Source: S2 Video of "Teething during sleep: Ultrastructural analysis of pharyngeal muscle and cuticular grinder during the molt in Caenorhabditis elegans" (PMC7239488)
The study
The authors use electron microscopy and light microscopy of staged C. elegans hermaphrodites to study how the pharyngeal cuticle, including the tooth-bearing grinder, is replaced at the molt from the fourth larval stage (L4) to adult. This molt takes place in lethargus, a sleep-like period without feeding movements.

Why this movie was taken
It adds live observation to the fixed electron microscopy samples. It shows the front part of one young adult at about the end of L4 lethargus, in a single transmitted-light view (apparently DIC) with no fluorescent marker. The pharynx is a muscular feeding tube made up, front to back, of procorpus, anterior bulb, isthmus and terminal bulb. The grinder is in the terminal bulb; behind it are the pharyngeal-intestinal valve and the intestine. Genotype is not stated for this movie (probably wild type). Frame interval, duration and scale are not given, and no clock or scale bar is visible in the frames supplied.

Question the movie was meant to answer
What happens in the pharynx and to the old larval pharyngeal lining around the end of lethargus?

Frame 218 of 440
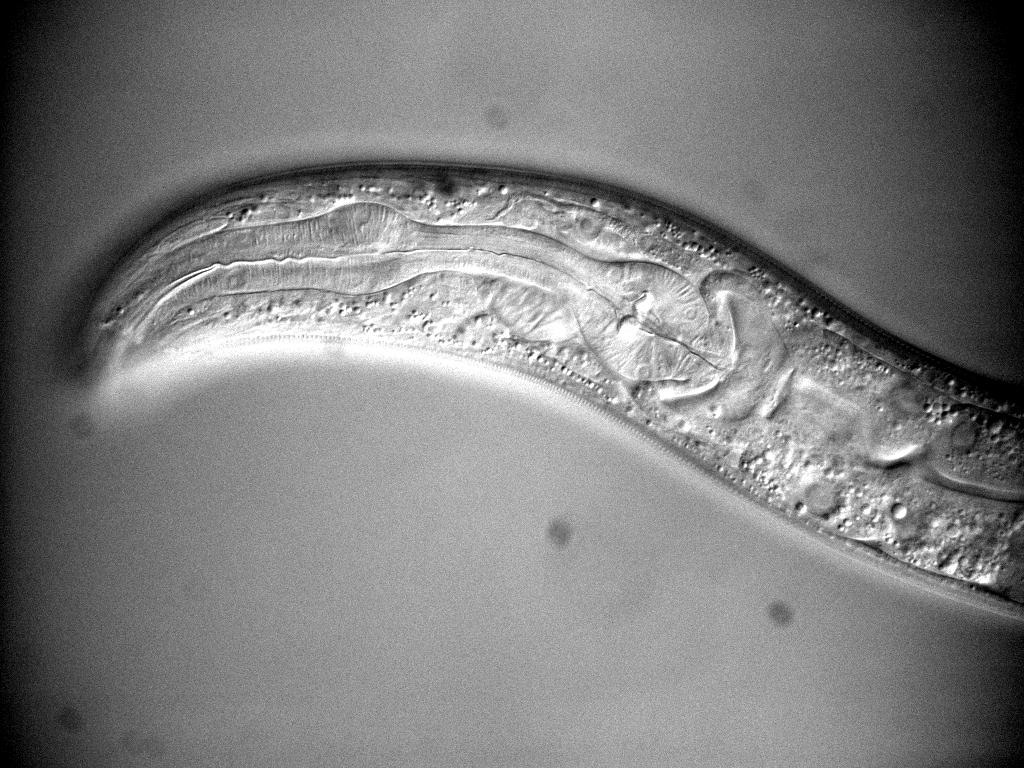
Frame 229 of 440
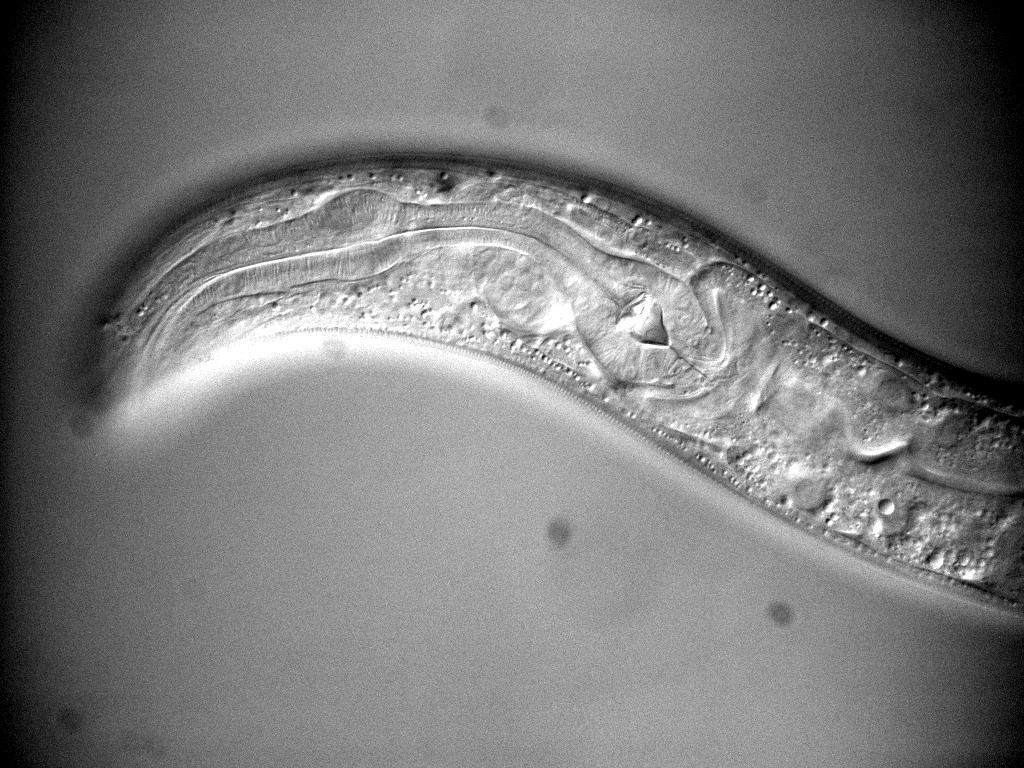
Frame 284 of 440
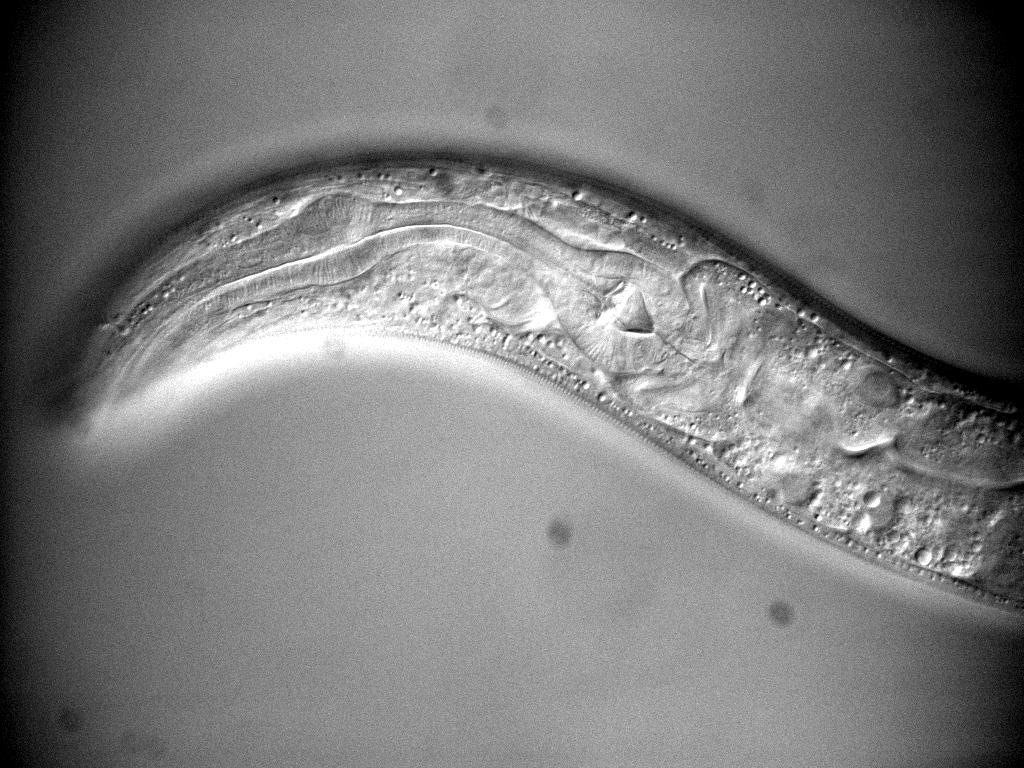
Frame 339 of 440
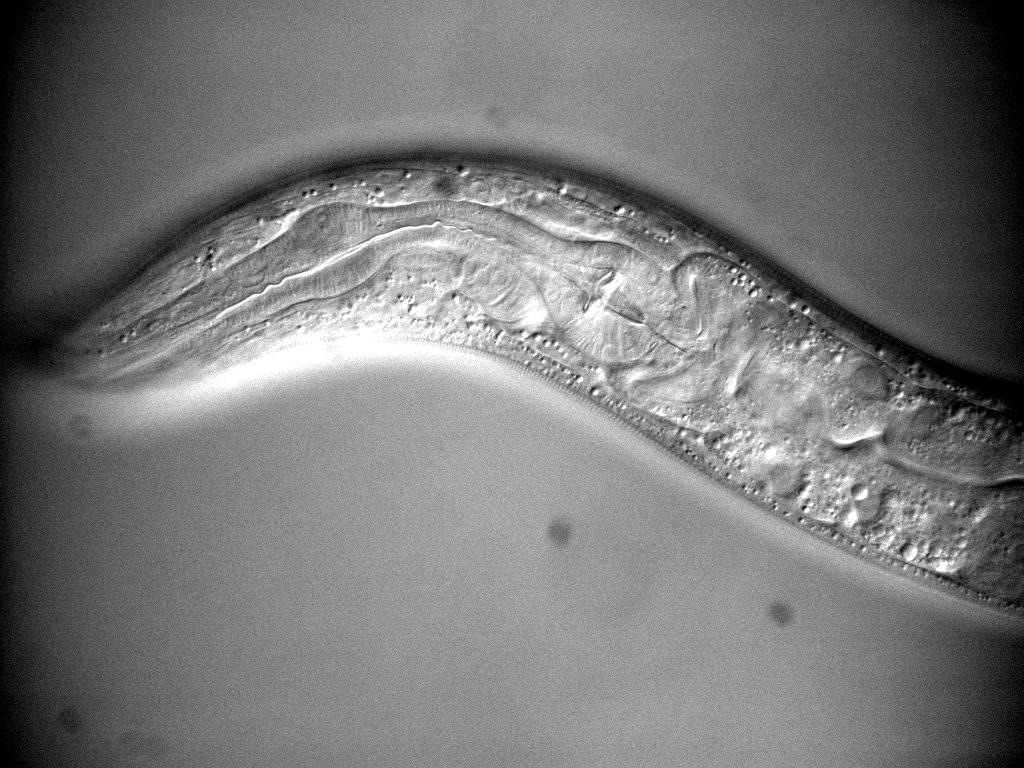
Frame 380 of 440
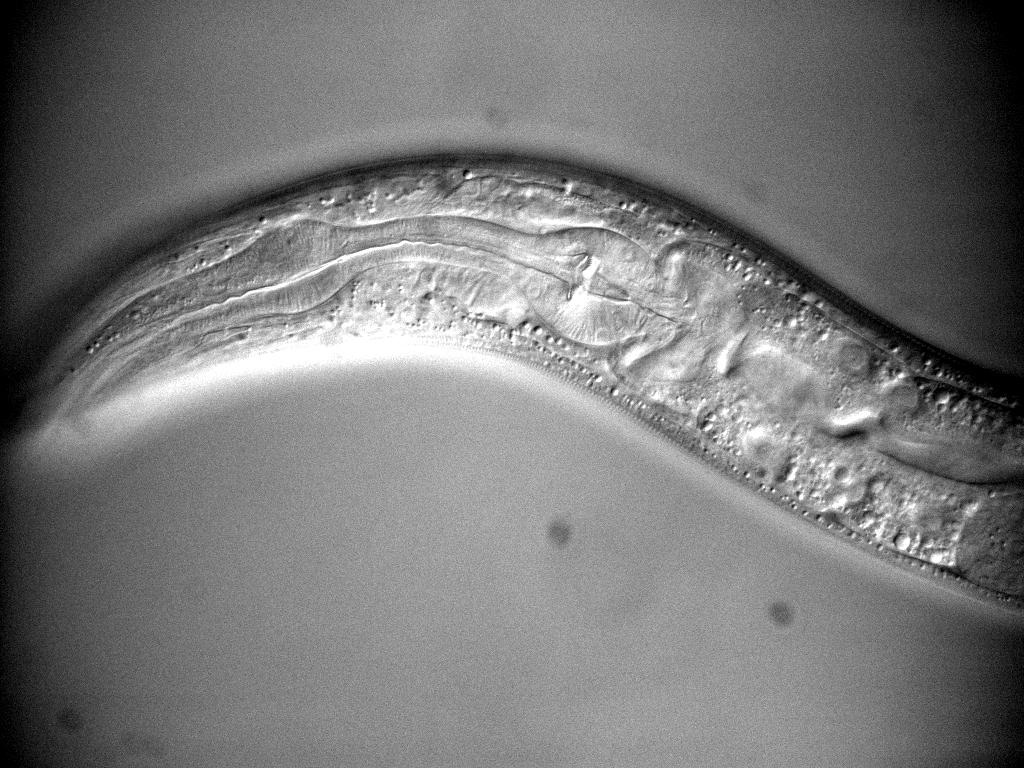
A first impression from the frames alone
Slack lining is pulled smooth at each bulb beat and crinkles again at rest. Seen: the procorpus lining is crinkled between beats (218, 226, 239, 264, 276, 302, 314, 327, 339) and smooth during bulb contraction (229, 284), while the outer edge of the procorpus muscle stays smooth. Head posture and focus hardly change from 284 to 330. Inference: the lining has spare length relative to the muscle and is anchored at or near the grinder, so each beat tugs it tailward. It could be old lining coming loose, or new lining made long to allow growth. A weak corpus contraction too small to open the lumen could also smooth it.

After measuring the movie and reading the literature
Bent worm throat's lining wrinkles, smooths each beat
In one newly moulted worm with a bent head, the inner lining of the feeding tube was wrinkled at rest and smooth in all five beats measured; the surrounding muscle lengthened at the same time, so a loose lining tugged by the rear bulb is not needed to explain it, though the cause was not tested.

What was not tested comes first. Nothing was perturbed, no mid-stage or settled adult was available, and transmitted light does not separate old from new lining. The cause is therefore inferred, from one animal.

The observation holds. In five of five beats with the head still, the wavy lining of the feeding tube becomes smooth: procorpus roughness falls from 0.96 px to 0.50-0.71 px, isthmus from 0.72 to about 0.2 px (by eye). Waves re-form at the same places across single beats (correlation 0.94-0.99).

The proposed cause, a slack lining tugged tailward by the rear bulb, is only partly supported. In five of five beats the posterior procorpus re-crinkles before the isthmus does, while the bulb is still partly or wholly open; in three (286, 300, 317) it is 90-99 % recovered with the isthmus 0-10 % recovered. A pull passing through the isthmus should not release the front first. The muscle is also not still: its striations spread along the axis by 2.4-7.4 % in five of five beats, while nearby body wall changes by -2.0 to -0.4 %. The lining's excess length drops by about 2 %, so muscle lengthening is large enough.

Results against a pure muscle account: in two of five beats (272, 331) the muscle is already about at rest while the lining is only 28-38 % recovered; stronger lengthening does not give a smoother lining (r = +0.33, n = 5); and procorpus roughness correlates with bulb opening (-0.85) at least as well as with measured strain (-0.76). A lag or a remaining pull could explain these. In the isthmus, smoothness follows bulb opening closely (-0.96), and pull and lengthening cannot be told apart.

Posture matters. Six of six straight-head rest frames have a nearly smooth procorpus (0.25-0.39 px). It crinkles as the head bends at 214-219, though bent frame 362 is fairly smooth (0.41). In the paper's other movie, a non-pumping L4, the isthmus lining looks wavy when tilted and nearly straight when aligned, so waviness needs neither beats nor the end of the molt.

The simplest account, about 60 % likely for the procorpus, is compression buckling in a bent, confined worm, taken up as pumping lengthens the muscle.

The paper does not mention this in the passages read; the figures opened show terminal bulb or grinder, and bent specimens were not sectioned. The nearest paper opened, PMC9629831, argues that this cuticle must flex with pharynx movement. What is left as new is the direct view, of modest interest.

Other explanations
1. Slack lining tugged tailward by the bulb/grinder (first reader). For: smoothing starts as the bulb opens; isthmus follows bulb opening (-0.96); the residual smoothness at 272 and 331 with muscle at rest and bulb open fits a remaining pull. Against: posterior procorpus recovers in 5 of 5 beats ahead of the isthmus, so a pull through the isthmus cannot be the sole cause; muscle stretch alone is large enough. Sole cause in procorpus 10 %, contributor there 30 %, contributor in isthmus 50 %.
2. Old L4 lining coming loose. For: in the paper's EM the L4 cuticle is separated and displaced in the terminal bulb during lethargus, and this movie shows its remnant swallowed. Against: no second layer seen by eye; crinkles persist after 386; depends on bending. DIC cannot exclude it. 15 %.
3. New lining made long for growth. Untested; 15 % as contributor.
4. Focus or tracing artefact. Seen by eye and by trace in 5 of 5 beats; body-wall controls small and opposite in sign. <3 %.

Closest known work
Nearest: PMC9629831 (Kamal et al. 2022; passages opened) argues the pharyngeal cuticle must be flexible enough for dorsoventral and anterior-posterior pharynx movements (citing Huang 2008, Avery 1993) and may be elastic. Same: axial motion loads the lining. Left as new: a direct view of the lining crinkling with bending and smoothing in five of five beats, with muscle lengthening measured alongside.
PMC1904197 (passages opened): pharynx anchored at the lips, radial foreshortening in pumping; no lining buckling in passages read.
PMC4232772 (passages opened): cuticle made at the molt; no crinkling in passages read.
Others (PMC4791602, PMC12002347, PMC5356515) seen only as search results. Avery 1993 and Singh & Sulston 1978 not opened, so earlier mention is possible.

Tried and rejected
First posture trace locked on to the muscle edge and was discarded, then redone. Fixed-reference strain drifted with outlier patches; replaced by per-beat references with body-wall controls and three patch sizes. Displacements on smooth outlines are ambiguous or hit the search limit and are not used. Dropped after re-checking: the claim that muscle relaxation alone times the procorpus recovery (3 of 5 beats, not 5) and that muscle strain sets the degree of smoothing (r = +0.33). Seven searches found no report of beat-linked smoothing.

